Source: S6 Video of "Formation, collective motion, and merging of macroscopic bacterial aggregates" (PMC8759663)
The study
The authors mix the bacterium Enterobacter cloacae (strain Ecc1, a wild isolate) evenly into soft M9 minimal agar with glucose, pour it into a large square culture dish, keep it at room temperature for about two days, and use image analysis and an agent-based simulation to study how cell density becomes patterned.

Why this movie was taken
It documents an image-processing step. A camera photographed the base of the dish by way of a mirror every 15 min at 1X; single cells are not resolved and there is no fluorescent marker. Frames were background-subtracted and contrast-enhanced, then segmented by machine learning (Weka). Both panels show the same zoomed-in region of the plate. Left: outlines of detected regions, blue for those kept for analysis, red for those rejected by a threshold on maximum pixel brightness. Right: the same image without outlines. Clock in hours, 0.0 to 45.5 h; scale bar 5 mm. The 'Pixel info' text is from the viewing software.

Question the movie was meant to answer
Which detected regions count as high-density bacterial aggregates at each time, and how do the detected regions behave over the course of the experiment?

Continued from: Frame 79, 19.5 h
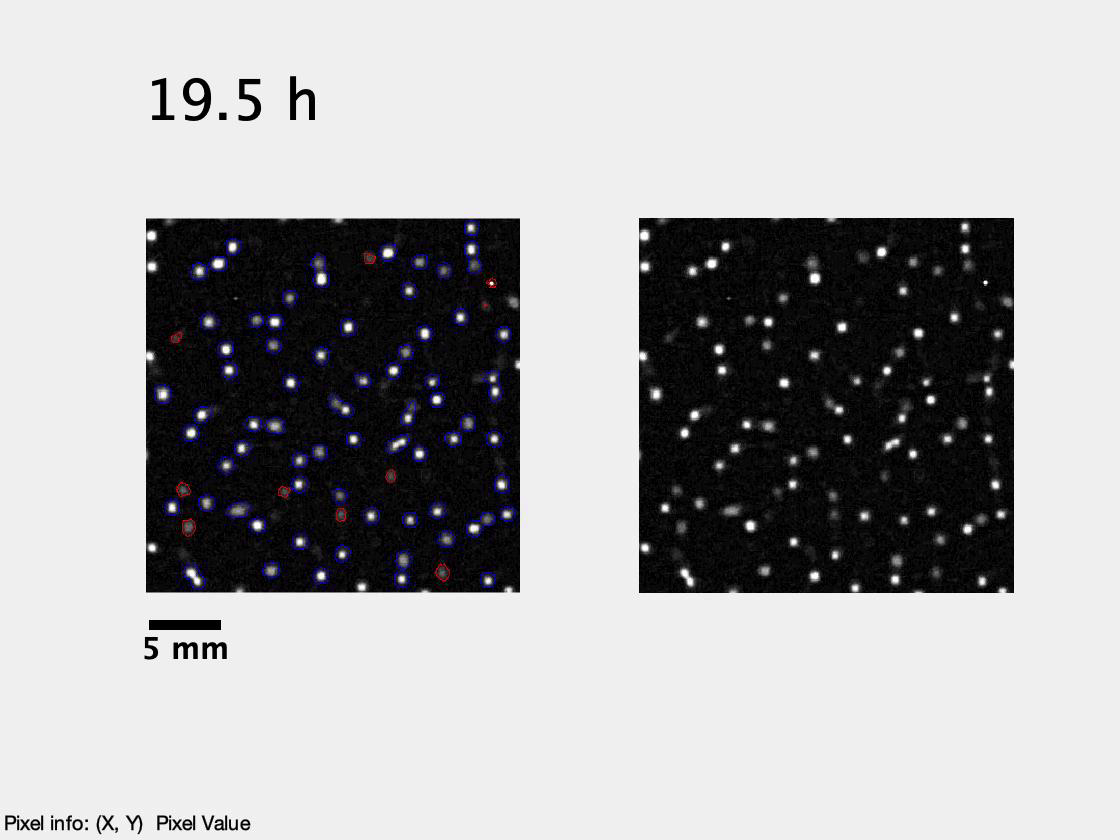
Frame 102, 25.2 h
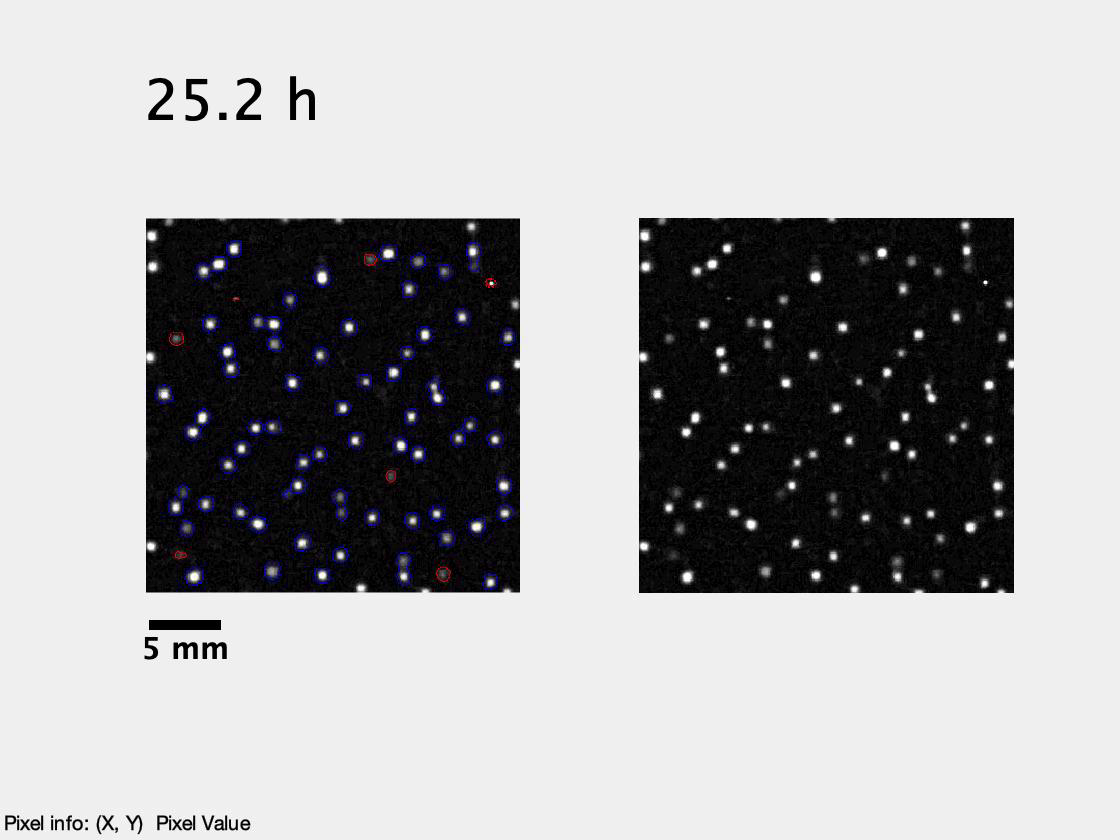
Neighbouring aggregates are now fusing, probably because their attractant fields overlap enough to bias cells of each toward the other. The close pair near the middle becomes one spot by about 20.8 h. A second pair near the right edge, about 1 mm apart at the start, joins at an intermediate position by about 21.8 h and is rounding up by 23 h. A pair at the lower left also becomes one. Where partners are unequal, the weaker seems to be absorbed: the diffuse patch beside a bright core near the top fades over several hours while the core hardly moves.

The cores that stayed separate up to 19.5 h can therefore merge once they are close enough. Several other pairs draw closer without fusing, one from about 1.3 to 0.9 mm apart, while most isolated aggregates move only 0.1 to 0.2 mm. Whole aggregates may creep, or cells may transfer between them; single cells are not resolved.

The elongated lower-left crowd contracts to a compact spot, and many tails and bridges fade, so loose cells are largely gathered. A few weak patches persist, some flipping across the threshold without clearly growing.

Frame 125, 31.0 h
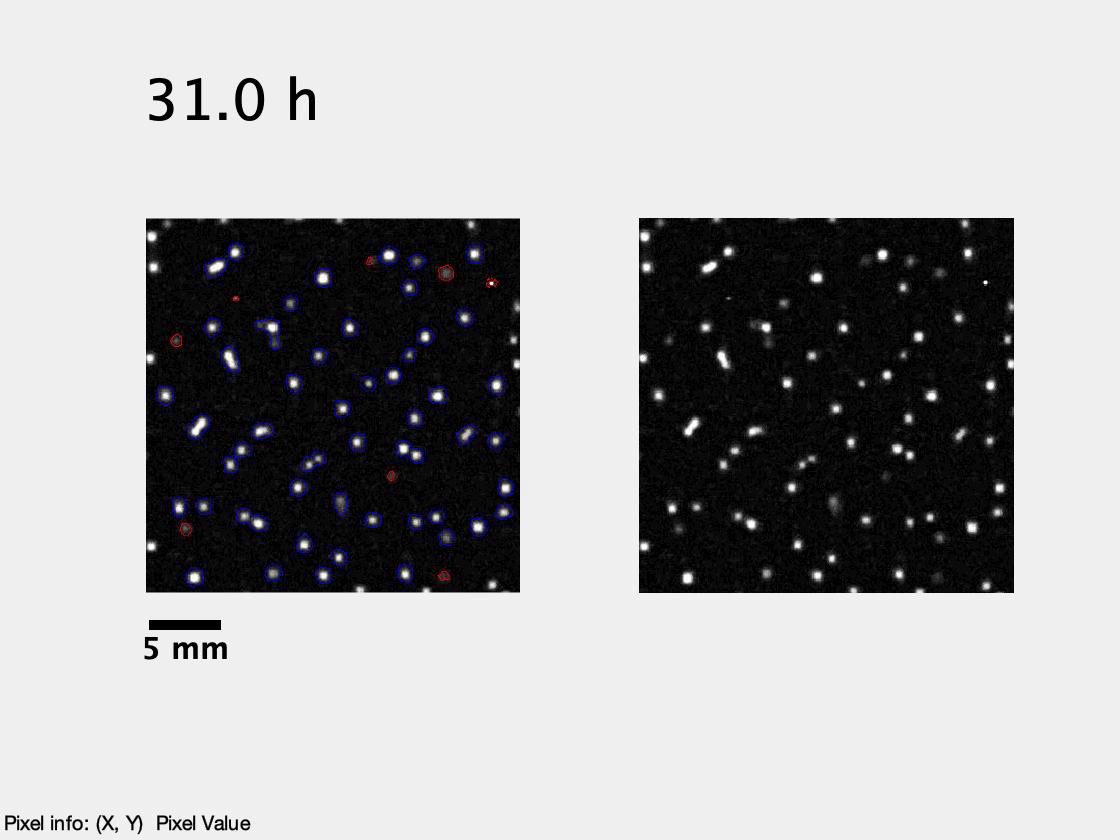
The aggregates are now coarsening: neighbours draw together and fuse, probably because each biases cells of the other up a shared attractant gradient. The close pair at right becomes one compact spot by about 28 h. Several wider pairs, about 1.1 to 1.3 mm apart at 25.2 h, close slowly and join into bars or dumbbells by 29 to 31 h. Attraction seems to reach farther than this, since some pairs 1.7 to 2.1 mm apart also close by 0.2 to 0.4 mm.

In similarly bright pairs, both partners shift inward and stay bright, so I now favour whole aggregates creeping over one draining into the other. Their gap closes at roughly 0.1 mm per hour, far slower than swimming. Cells might swim in all directions with a small net bias, or most might barely move, as reported for dense E. cloacae aggregates (PMC6098138). The study's microscopy movies show one aggregate edge advancing and another receding, each by at most about 0.05 mm per hour, which supports creeping. Unequal neighbours still seem to be absorbed: weak patches beside brighter cores fade or lean into them. Two weak patches in the lower half instead pool into one diffuse patch.

Kept regions fall from roughly 70 to 55, mainly through merging, with some threshold and edge losses. Most isolated aggregates barely move.

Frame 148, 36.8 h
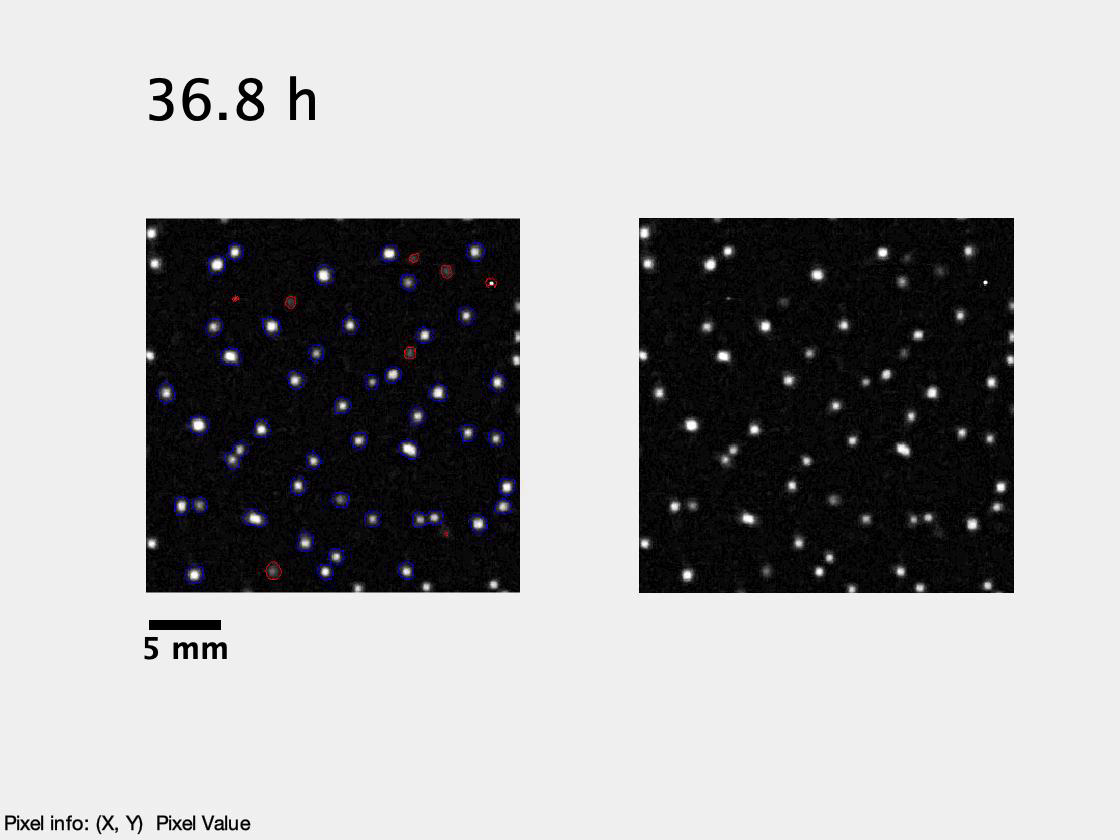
The aggregates continue to coarsen, and fused partners now round up into single spots, probably because cells keep climbing one shared attractant peak. Most of the bars and dumbbells of 31.0 h are compact by about 34 h. The small central pair joins by 33 h and is one spot by 34 h, and the brighter pair to its right fuses by about 35 h, still slightly elongated.

Wider pairs keep approaching as well: several in the lower part of the field that start 1.4 to 1.7 mm apart close by roughly 0.3 to 0.4 mm. Attraction therefore continues to act across more than a millimetre of agar.

Weak patches lose out. Several vanish or drop below the threshold, some far from any bright neighbour, so their cells may be dispersing as well as being absorbed; cell fate is not resolved. Kept regions fall to about 45. Isolated aggregates share a slight common shift of about 0.15 mm, which is unlikely to be migration. The fixed specks do not share it, so the gel probably moved slightly, unless those specks lie on the optics rather than the dish.

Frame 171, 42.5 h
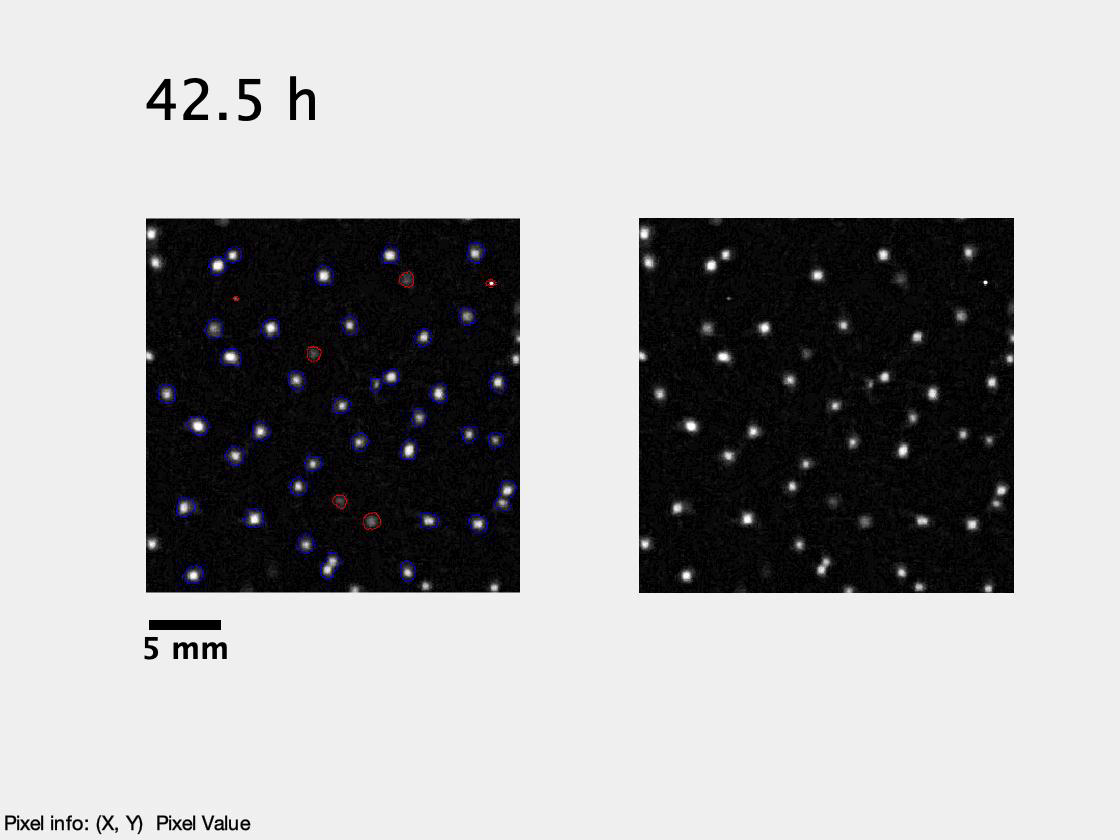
The aggregates are still coarsening, but some now seem to be loosening as well, perhaps because attractant signalling or swimming weakens as nutrients or oxygen run low. Fusion goes on: a close lower-left pair joins by about 38.8 h and is one spot by 39.5 h, and two more pairs lower in the field are single by 42.5 h, one still trailing a faint tail. Other pairs are still closing, the lowest from about 1.3 to 0.7 mm apart.

Four weak patches fade out by about 40.5 h. Meanwhile four formerly kept aggregates dim steadily in place, broaden slightly and drop below the threshold, the first by about 40 h and the last by 42.5 h. The fixed speck stays bright, so general dimming is an unlikely cause. Broadening away from close neighbours fits cells spreading out better than absorption, which strengthens the dispersal I suggested at 36.8 h. The study's whole-dish movie shows aggregates vanishing over a widening area elsewhere from about 40 h, so this loosening may be part of a dish-wide change. Growth no longer appears to offset these losses.

About 40 regions remain kept, so the count now falls through both fusion and fading.

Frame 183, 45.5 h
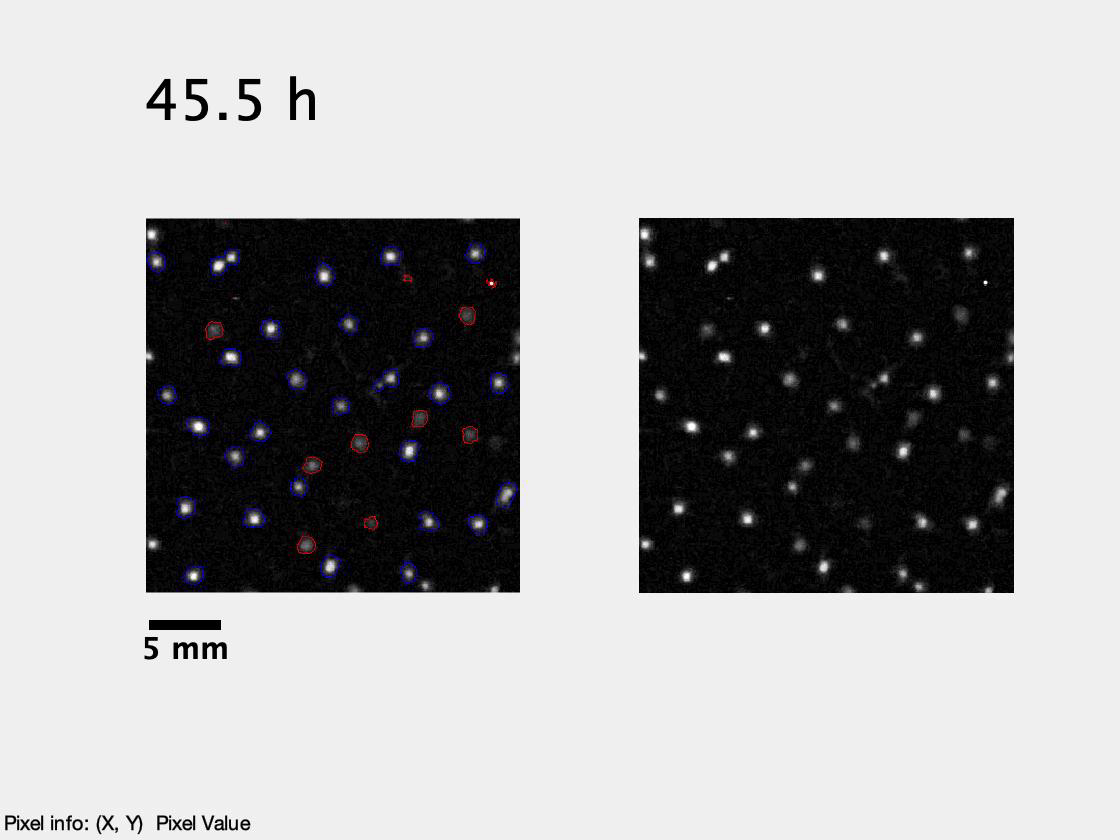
Dispersal is now overtaking fusion as the main way aggregates are lost, probably because attraction can no longer hold the smaller crowds against random swimming. Eight formerly kept aggregates dim, most of them broadening in place, and fall below the threshold: one by 43.5 h, four more by 45.0 h and three by 45.5 h. The first has almost vanished by the end, and the four already loosening at 42.5 h fade away or nearly so. About two thirds of all aggregates dim by more than a tenth, while the brightest dim least and stay compact. Initial brightness predicts survival better than position in this field, as expected if larger crowds sustain steeper attractant gradients.

Immobile cells would stay put, and lysis alone would dim an aggregate without widening it, so weaker secretion or sensing, or slowed cells swimming again, fits better. In E. coli, aggregates disperse when background attractant builds up and masks the gradient (PMC5056481), another possibility here. None is measured. The whole-dish movie shows a cleared area spreading but not yet reaching this region by 45 h.

Fusion continues: the close pair near the lower edge becomes one spot by about 45 h, the right-edge pair merges into an elongated body, and the upper-left pair is still closing. Kept regions drop from nearly 40 to below 30, so rejection now mostly marks crowds dispersing.

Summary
*Enterobacter cloacae* cells probably gather by swimming up gradients of an attractant they release themselves, so dense crowds recruit more cells; neither cells nor attractant is resolved. Faint blotches that foreshadow the later crowds take shape from about 4 to 5 h, and patches are detected persistently from about 6 to 7 h, probably because growth must first raise the density. Broad, weak crowds then appear across the field. From about 10 h some collapse into bright cores, and by 15 to 17 h most crowds have condensed, with elongated ones contracting or splitting into spots. Cores brighten within 15 to 30 minutes while the rings around them drain and the total changes little, which favours inward migration over local growth alone. Aggregates mostly hold their places until about 19.5 h, although some close pairs already draw nearer. Neighbours fuse from about 20.5 h, and coarsening continues to the end. From about 40 h several kept aggregates dim and broaden in place, and by 45.5 h most have dimmed, perhaps because attraction weakens as conditions in the agar change. At 45.5 h the population remains patterned, with fewer, more widely spaced aggregates.

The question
The movie answers this partly. Regions above the brightness threshold count as aggregates: five at 10.8 h, about 50 at 15 h, about 70 at 19.0 h, 55 at 31.0 h and just under 30 at 45.5 h. They appear, condense, mostly persist, then fuse or fade; rejected regions are early gathering crowds, weak patches or late dispersing ones. The contrast between 10.8, 31.0 and 45.5 h shows this best. The labels are imperfect. The speck kept at 0.0 h is probably debris, edge-touching aggregates seem excluded, and the 19.2 h frame has a brightness artefact. No frame calibrates brightness to cell density, so "high-density" remains operational.

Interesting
1. Whole aggregates seem to creep together, closing gaps at up to about 0.1 mm per hour, some from about 2 mm apart. This could mean overlapping attractant fields. Aggregated *E. cloacae* cells are reported to be nearly immobilised (PMC6098138), so creep may need cells to regain motility. I am confident of the convergence, less so of its cause. Mixed fluorescent strains, with chemoreceptor or *cheY* mutants, could separate migration from cell exchange.

2. Late aggregates broaden as they dim, while the brightest stay compact, and brightness predicts survival better than position in this field. Elsewhere on the dish a cleared area spreads from about 40 h, so dispersal is dish-wide. Secretion or sensing may weaken, or attractant may build up and mask the gradients, as in *E. coli* (PMC5056481). I am fairly sure of the broadening, unsure of the mechanism. Single-cell tracking with viability staining, and adding glucose or oxygen, would test this.

3. Elongated crowds above about 2 mm split into spots roughly 1 mm apart, while one of 1.7 mm contracts to a single spot. Attraction may have a characteristic range, but this rests on few examples. Measuring spacing across many crowds while varying cell density and agar concentration, which alters swimming, would test it.

